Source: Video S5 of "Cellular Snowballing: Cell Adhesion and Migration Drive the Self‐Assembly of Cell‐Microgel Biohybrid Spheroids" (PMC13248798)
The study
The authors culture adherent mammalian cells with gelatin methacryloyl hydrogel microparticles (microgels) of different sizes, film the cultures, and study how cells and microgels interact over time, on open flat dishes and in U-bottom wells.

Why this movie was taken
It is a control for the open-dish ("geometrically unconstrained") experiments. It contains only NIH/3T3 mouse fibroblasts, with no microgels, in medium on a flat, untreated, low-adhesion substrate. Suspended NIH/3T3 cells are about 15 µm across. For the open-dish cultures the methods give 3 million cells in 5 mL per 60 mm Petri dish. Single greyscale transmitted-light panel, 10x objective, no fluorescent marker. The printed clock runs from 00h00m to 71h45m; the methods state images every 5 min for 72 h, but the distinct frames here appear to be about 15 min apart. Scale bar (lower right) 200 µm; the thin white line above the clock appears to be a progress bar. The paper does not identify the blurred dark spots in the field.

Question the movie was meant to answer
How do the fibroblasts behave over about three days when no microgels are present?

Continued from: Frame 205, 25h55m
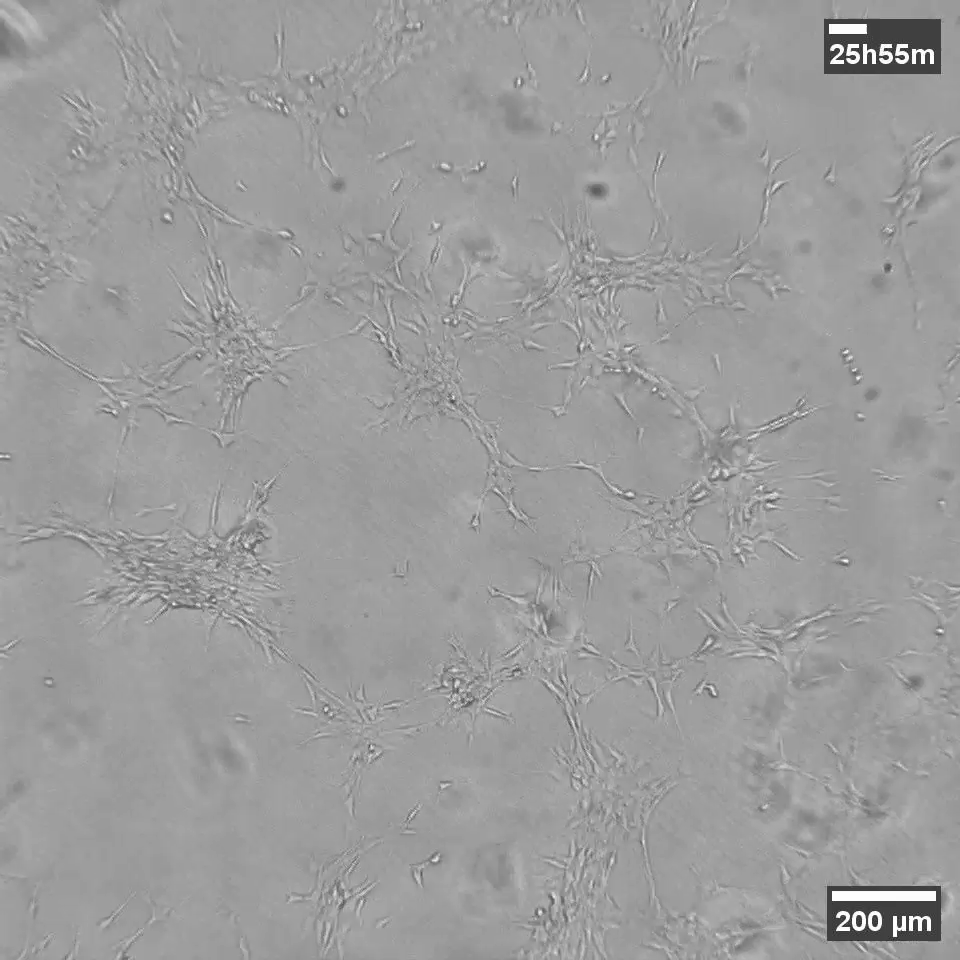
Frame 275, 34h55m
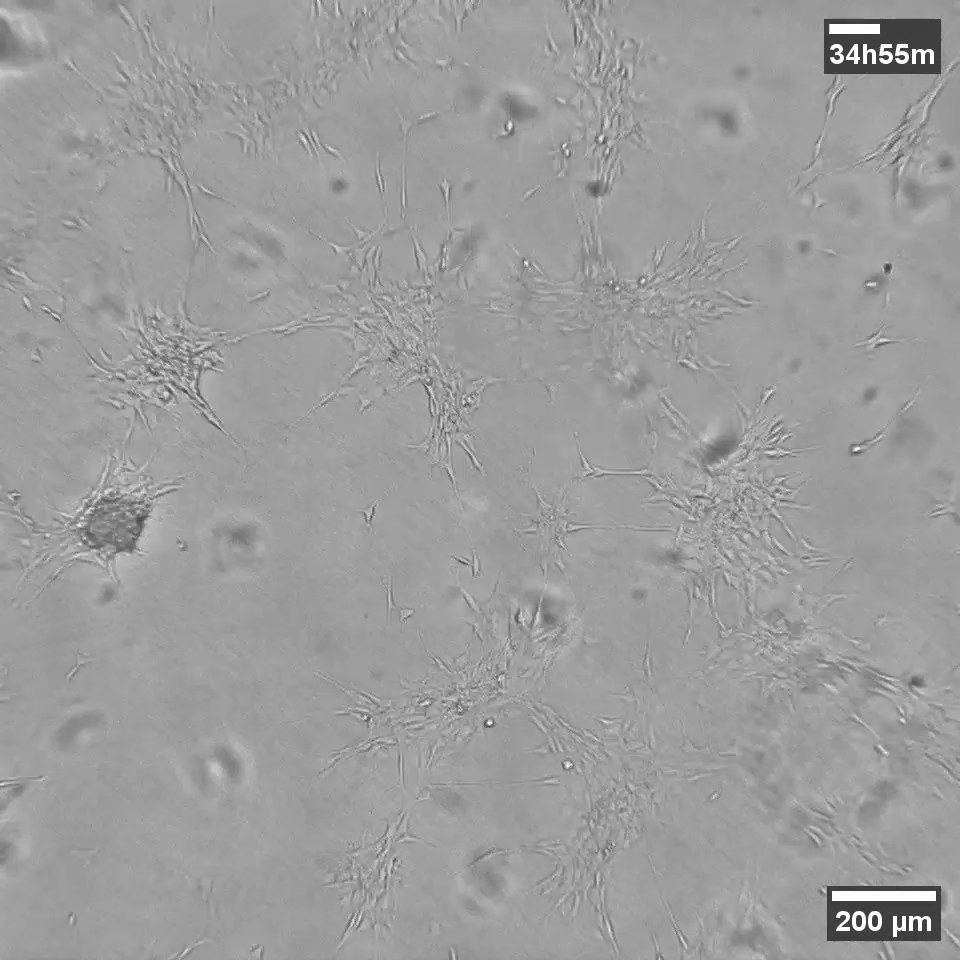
The lower-left fibroblast mass has crossed from anchored sheet to compact, probably multilayered aggregate: contraction has beaten part of its grip on the substrate. From 27h35m to 30h30m its edges bow inward between spindle-tipped points, the shape expected when actomyosin tension is held by discrete anchors, and the long cord to the node below is no longer continuous by about 30h20m. The middle then thickens. Between 32h40m and 32h55m the mass collapses in one step: the spines along its right and lower sides are gone, its edge there is smooth and beaded, and its centre has moved nearly 90 µm toward its surviving left tail. By 33h25m it is a core about 130 µm across. A thin cord to the node above survives the collapse, so the failed anchors were probably those opposite the tail. Slow shortening followed by this jump suggests elastic recoil, though no force was measured. By 34h55m processes surround much of the core, so its rim is regripping and the cells there are alive.

Elsewhere, nodes merge but stay flat: two starbursts below centre become one, and the right-hand cords gather into a broad fan. Compaction is therefore local, probably where traction exceeds anchorage.

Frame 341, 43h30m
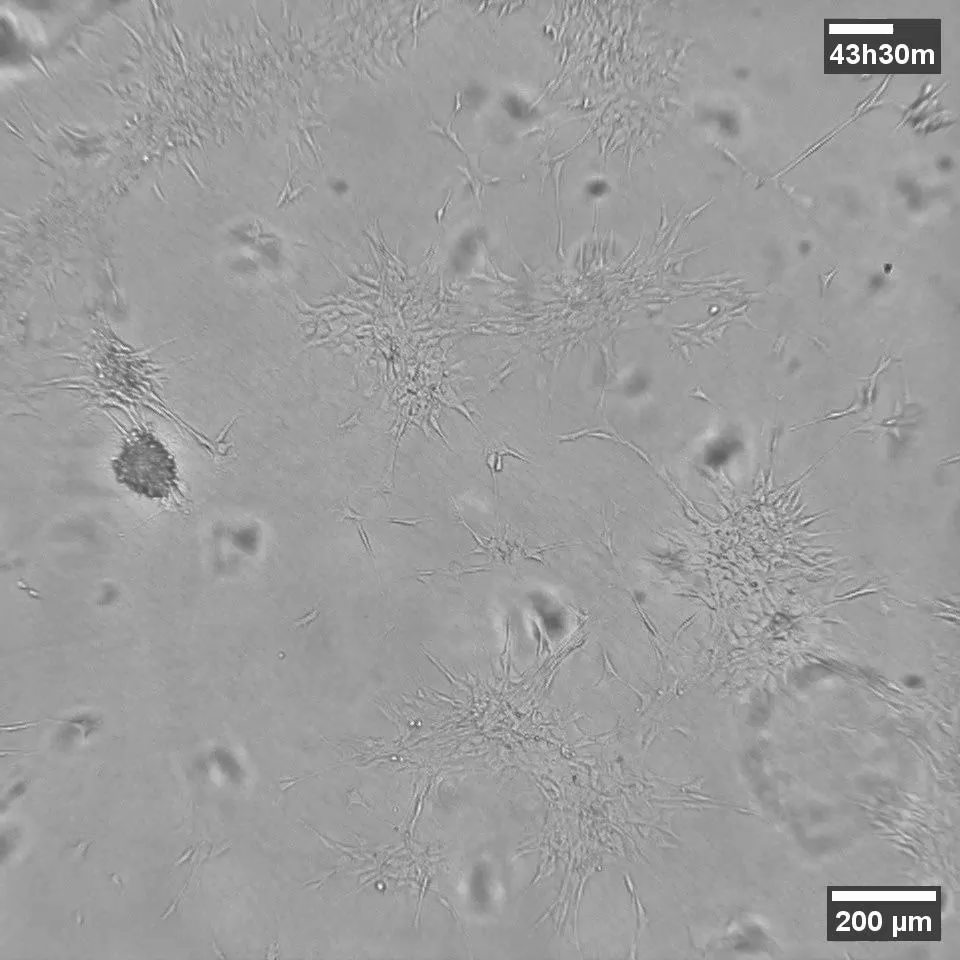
The compact fibroblast aggregate stays three-dimensional and behaves as one mechanical body, hauled between competing tethers. It first jumps toward its surviving tail, moving about 85 µm between 35h25m and 35h40m and about 130 µm in all by 36h20m; the processes reaching the starburst above stretch into a cord, so part of its hold on that side or on the dish probably gave way. Its course then reverses: over about six hours it moves toward and beneath that starburst at just under 30 µm per hour. The starburst also shifts, and their centre-to-centre gap closes from about 350 to 190 µm by 43h30m. Actomyosin traction along the cord best explains this, although rim cells crawling could help. The opposing tail draws out into taut, parallel strands, is lost between 42h15m and 42h25m, and the aggregate promptly steps about 30 µm away from it, as expected if that tail was carrying load.

The starburst loses its right-hand bridge by 40h35m, then shifts leftward and narrows, consistent with unbalanced tension. The aggregate's rim regrips, yet its core does not re-spread, suggesting that internal cohesion now outweighs substrate grip.

Elsewhere the nodes stay flat and broaden; the upper-left sheet extends into a wide band. Migration and perhaps proliferation there still keep pace with contraction.

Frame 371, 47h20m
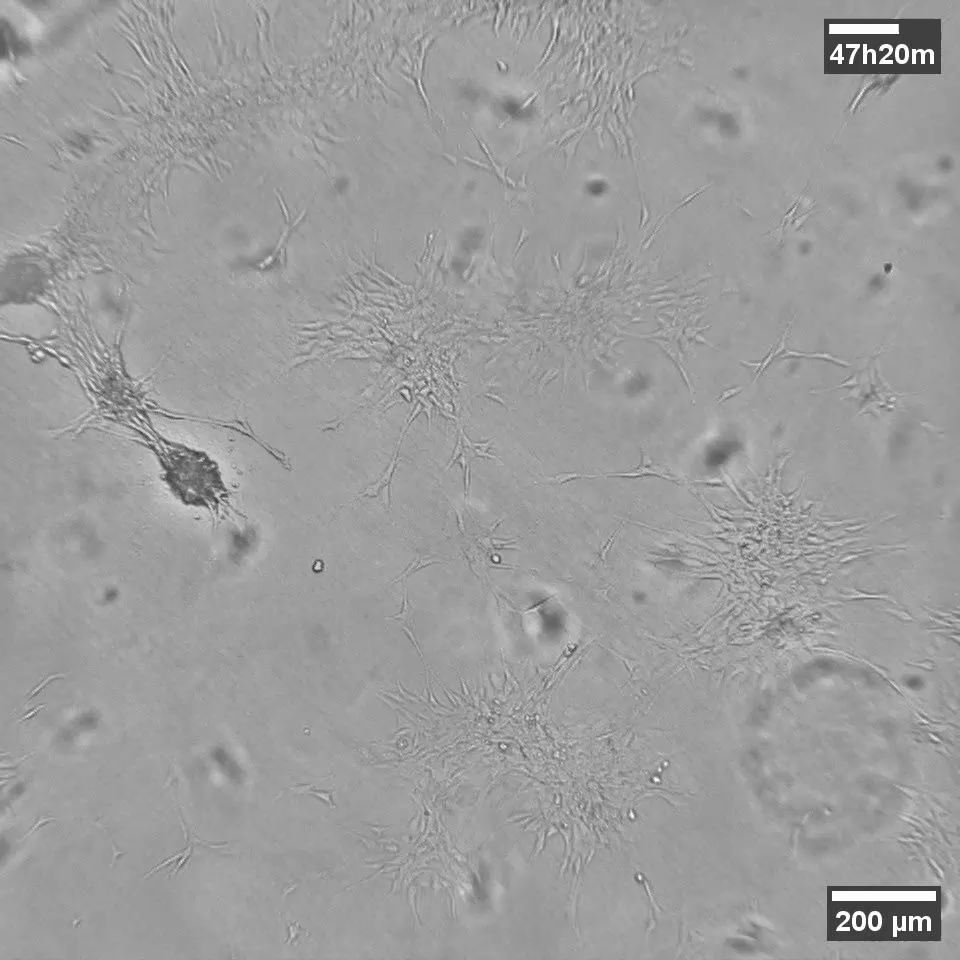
The compact fibroblast aggregate is no longer being reeled in: it now sits stretched between the starburst and a new foothold at its far rim. It travels roughly 90 µm, mostly sideways, and its gap from the starburst, 190 µm at 43h30m, reopens to about 210–230 µm. The broad bridge becomes a narrow neck of parallel strands, and the round core draws out toward clawed processes opposite. Rim cells probably crawl and pull while the neck resists, so a cohesive aggregate can still deform. Specks around it from 46h05m could be blebs or shed fragments, so some surface cells may be dying.

A second dense mass, probably another aggregate, enters at the left edge by 46h05m and advances. Between 46h40m and 47h20m, the starburst's left-hand spines are replaced by long strands running toward it. Such fast realignment favours cords pulled taut over new outgrowth, suggesting that tension now spans several bodies.

The other nodes stay flat, and the central pair's right flank retracts modestly.

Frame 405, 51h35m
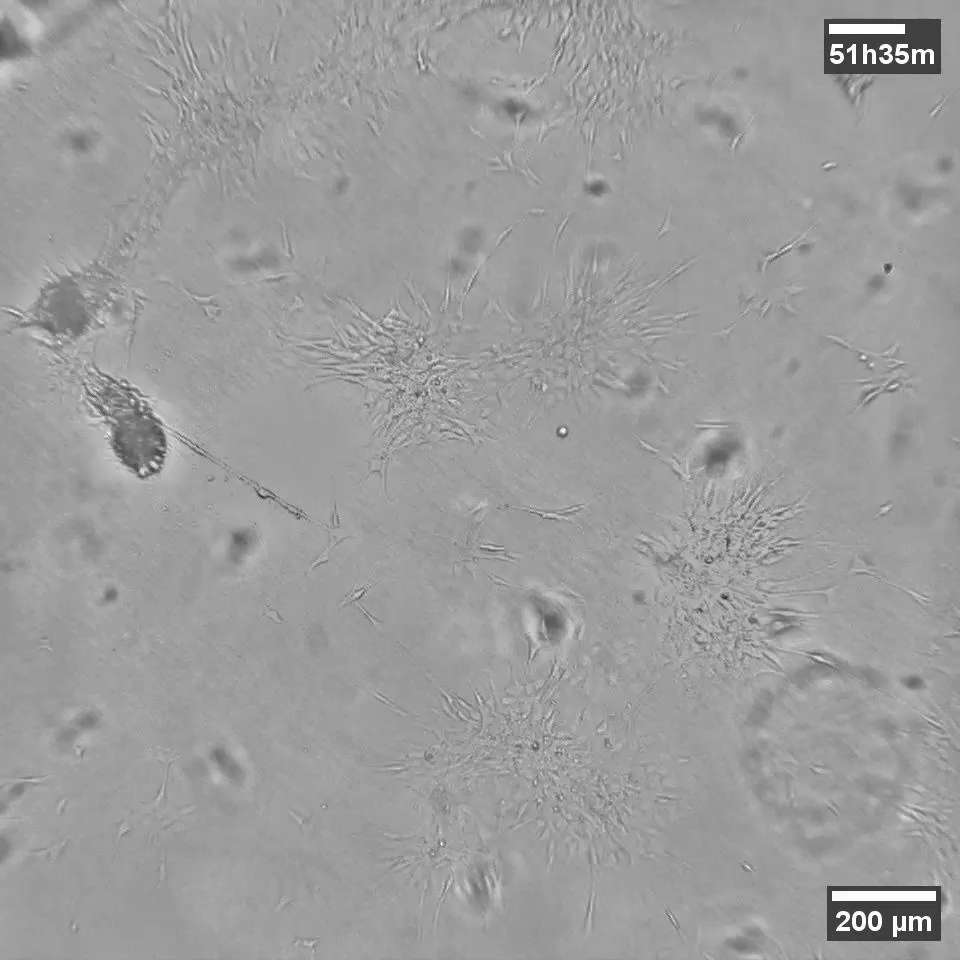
The compact fibroblast aggregate has lost its far-rim foothold and snapped back into the starburst, so the standoff at 47h20m ended in contraction. By 48h05m the starburst is drawn into a narrow cable of aligned strands. Between 49h25m and 50h20m the second dense mass advances about 60 µm as its broad link to the upper-left sheet narrows, and the starburst–aggregate neck begins to shorten. The foothold's processes stretch into long legs from 50h20m and still hold at 51h25m. Ten minutes later they are gone, and the aggregate has jumped roughly 150 µm, rounded up and absorbed most of the neck. As at 32h55m, slow loading followed by a fast jump favours anchor failure and elastic recoil over crawling. Bright beads on the freed rim are probably retracted or blebbing cells.

The two aggregates now lie about 290 µm apart, down from about 500 µm, though their connection looks thin. A long, straight side cord still tethers the first, probably under tension.

The right-hand node shifts about 70 µm leftward, and a gap opens in the top sheet, but both remain flat.

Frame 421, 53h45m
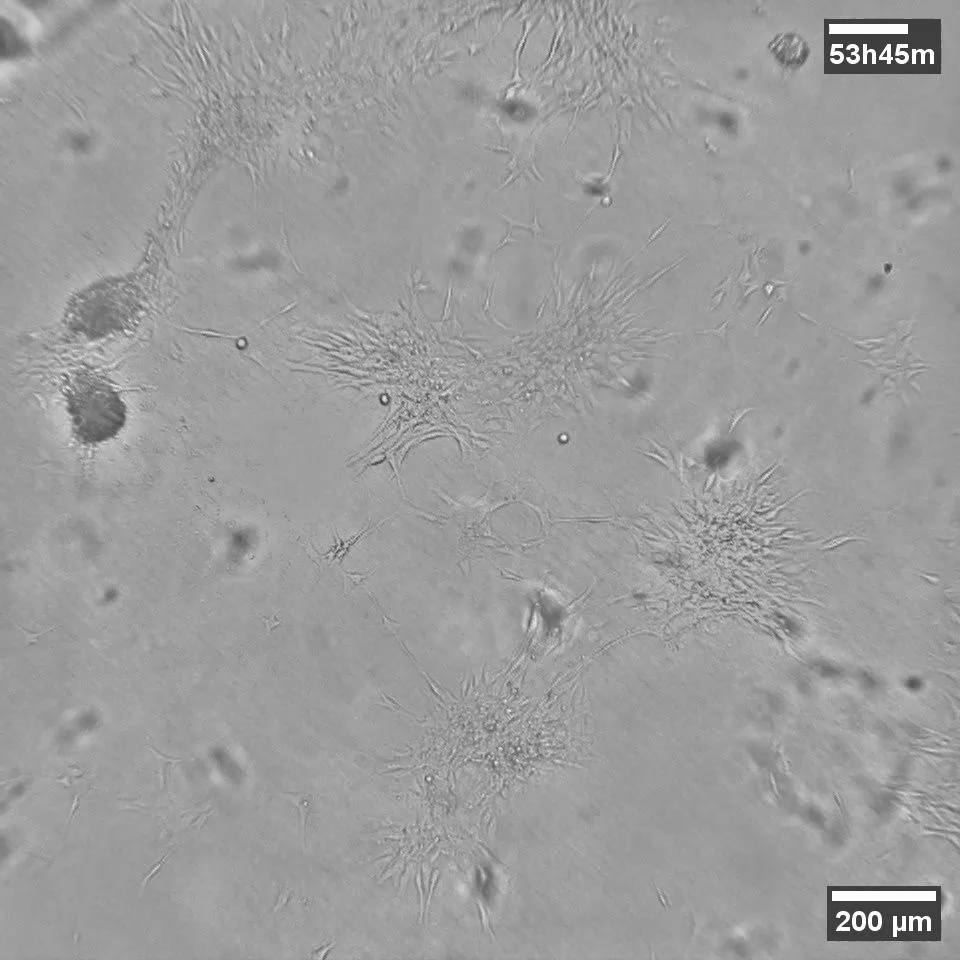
The fibroblast network is shedding anchors in a burst, and the two aggregates use the slack to close up. Between 52h20m and 52h40m the first aggregate's side cord snaps, the second loses its outer tether, and the node below centre pulls in its right flank. The right-hand node's lower edge bows inward, leaving a cord between those two nodes. Load passed on by each failure could cascade, but such near-simultaneous losses could also reflect a disturbance of the dish.

The aggregates draw together from about 290 to 200 µm, so their thin-looking connection probably bears load. They remain distinct, with strands between them. The second's link to the upper-left sheet narrows into a smooth cable, as expected under tension.

Losing anchorage is not fatal: the cord's freed end rounds into a small cell cluster by 53h05m, then re-spreads as a star by 53h45m, and rounded cells in the node below centre flatten again. A compact ball near the upper right edge may be a small detached cluster.

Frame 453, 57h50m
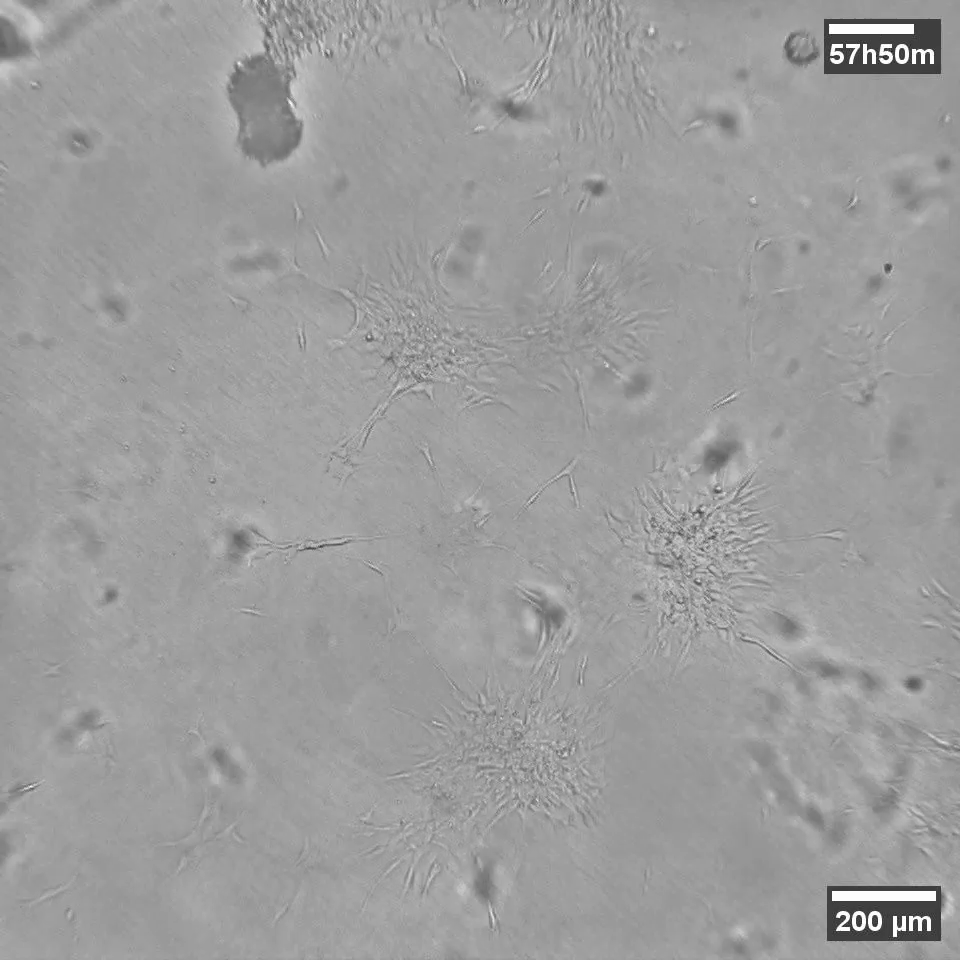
The two fibroblast aggregates have lost most of their footholds and been hauled together into the top sheet, the largest recoil so far. The load builds slowly first: their gap narrows from about 190 to 140 µm by 56h20m. Meanwhile, between 55h25m and 55h35m, the sheet's lower flank, facing the central pair, lets go and becomes a smooth arc running into the cable. Then, between 56h30m and 56h45m, the pair jumps about 540 µm along the cable's line, leaving bare ground and a few spindle cells. At over half a millimetre in 15 minutes, that is far too fast for crawling, so stored actomyosin tension released by anchor failure fits best. One long, thin tether still ties the pair to the dish at 56h45m and has parted by 57h15m.

The aggregates now form one two-lobed body. Its lasting waist suggests contact or early fusion, not complete rounding. Beaded, rounded cells at its junction with the sheet probably lost anchorage too.

The central pair's left flank retracts in the same ten minutes as the sheet's flank, which could mean shared load or a common disturbance; it then partly re-spreads, keeping one long tether. The right-hand node and the one below centre lose their cord but stay flat starbursts, so substrate grip still holds there.

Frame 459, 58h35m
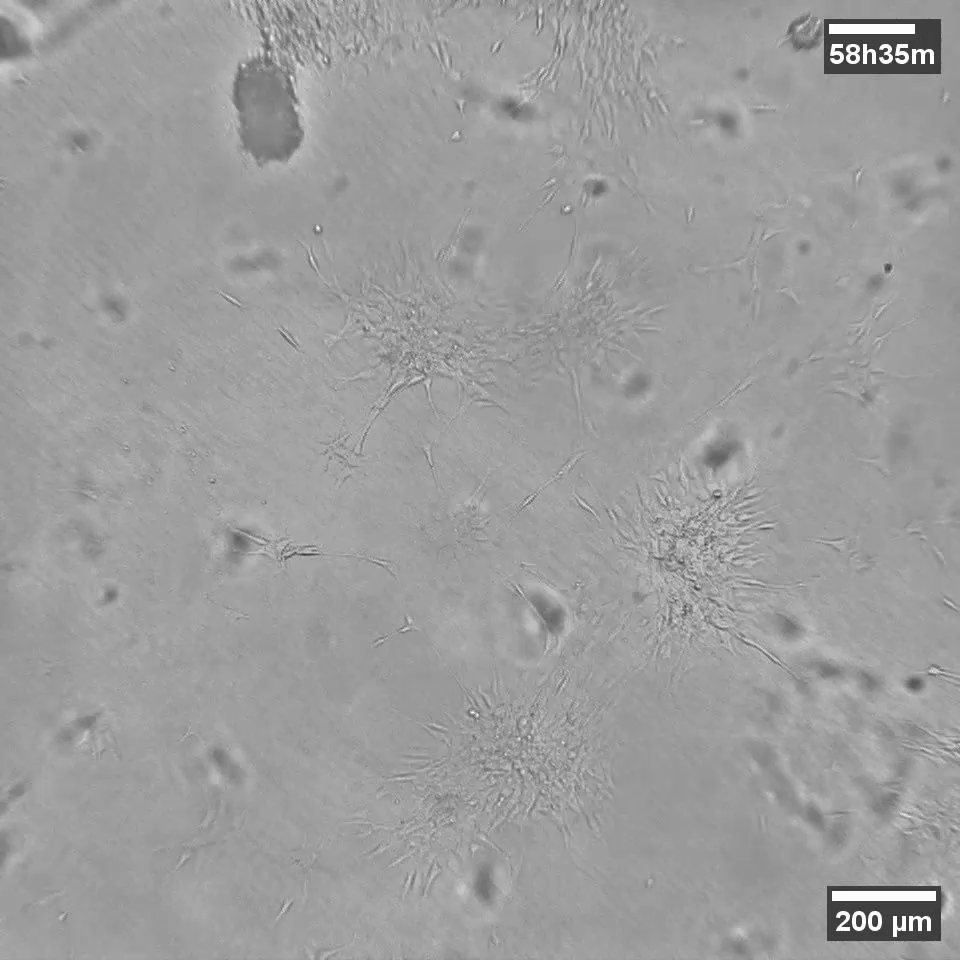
The two fibroblast aggregates are now coalescing, so the contact left open at 57h50m was probably early fusion. Their waist fills in gradually over 45 minutes, leaving one oval about 200 µm long and 130 µm wide, with little change in overall length. Growing cell–cell contact and cortical contraction would minimise exposed surface in this way, although slight rotation of the body could also hide a waist, and cell mixing cannot be seen. The oval stays beside the top sheet without another jump. Its stillness shows only that the forces on it now balance: tension may have fallen, or may still be held by the sheet and its remaining anchors.

The flat nodes keep their ground and radial spindles, showing that substrate grip still balances contraction there. The central pair retains its long lower tether while cells along its left flank rearrange. Left of centre, an isolated strand bunches into a small knot with a thin tail, probably a local contraction. Few bright round cells appear, either dividing or detached.

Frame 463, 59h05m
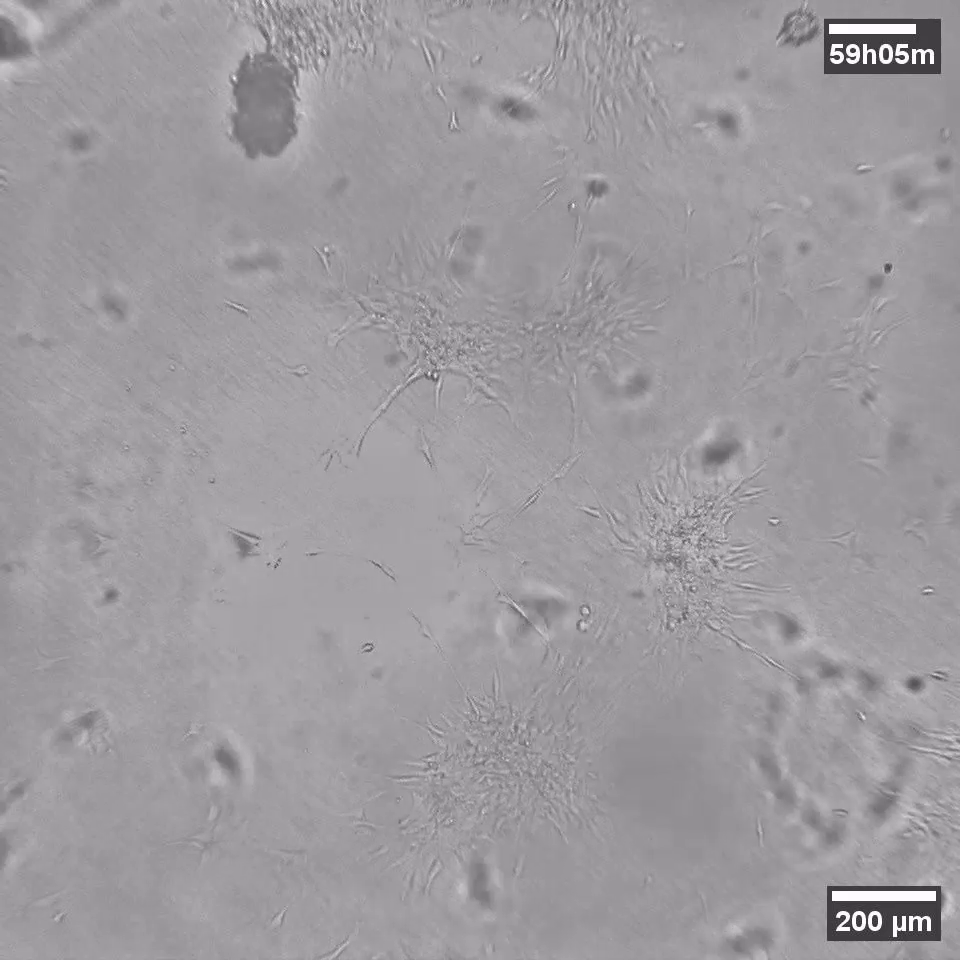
The fibroblasts are still proliferating, and one division can now be followed. Between the right-hand node and the node below centre, a cell rounds up by 58h45m, becomes a bright oval with a faint inner bar (possibly a metaphase plate) by 58h55m, and is two touching spheres at 59h05m. Rounding and pinching within half an hour fit mitosis and cytokinesis better than detachment, so at least some of the bright round cells left ambiguous earlier are dividing. Another round cell, at the base of the central pair's tether, has not been resolved.

Nearby, two neighbouring cells diverge: one rounds up, while the other becomes a spindle whose thin process reaches the node below centre, probably a new link made by protrusion.

The fused aggregate keeps its oval shape beside the top sheet, consistent with balanced forces rather than proof of low tension. The left-hand strand looks broken at 59h05m, but image smoothing there makes rupture uncertain.

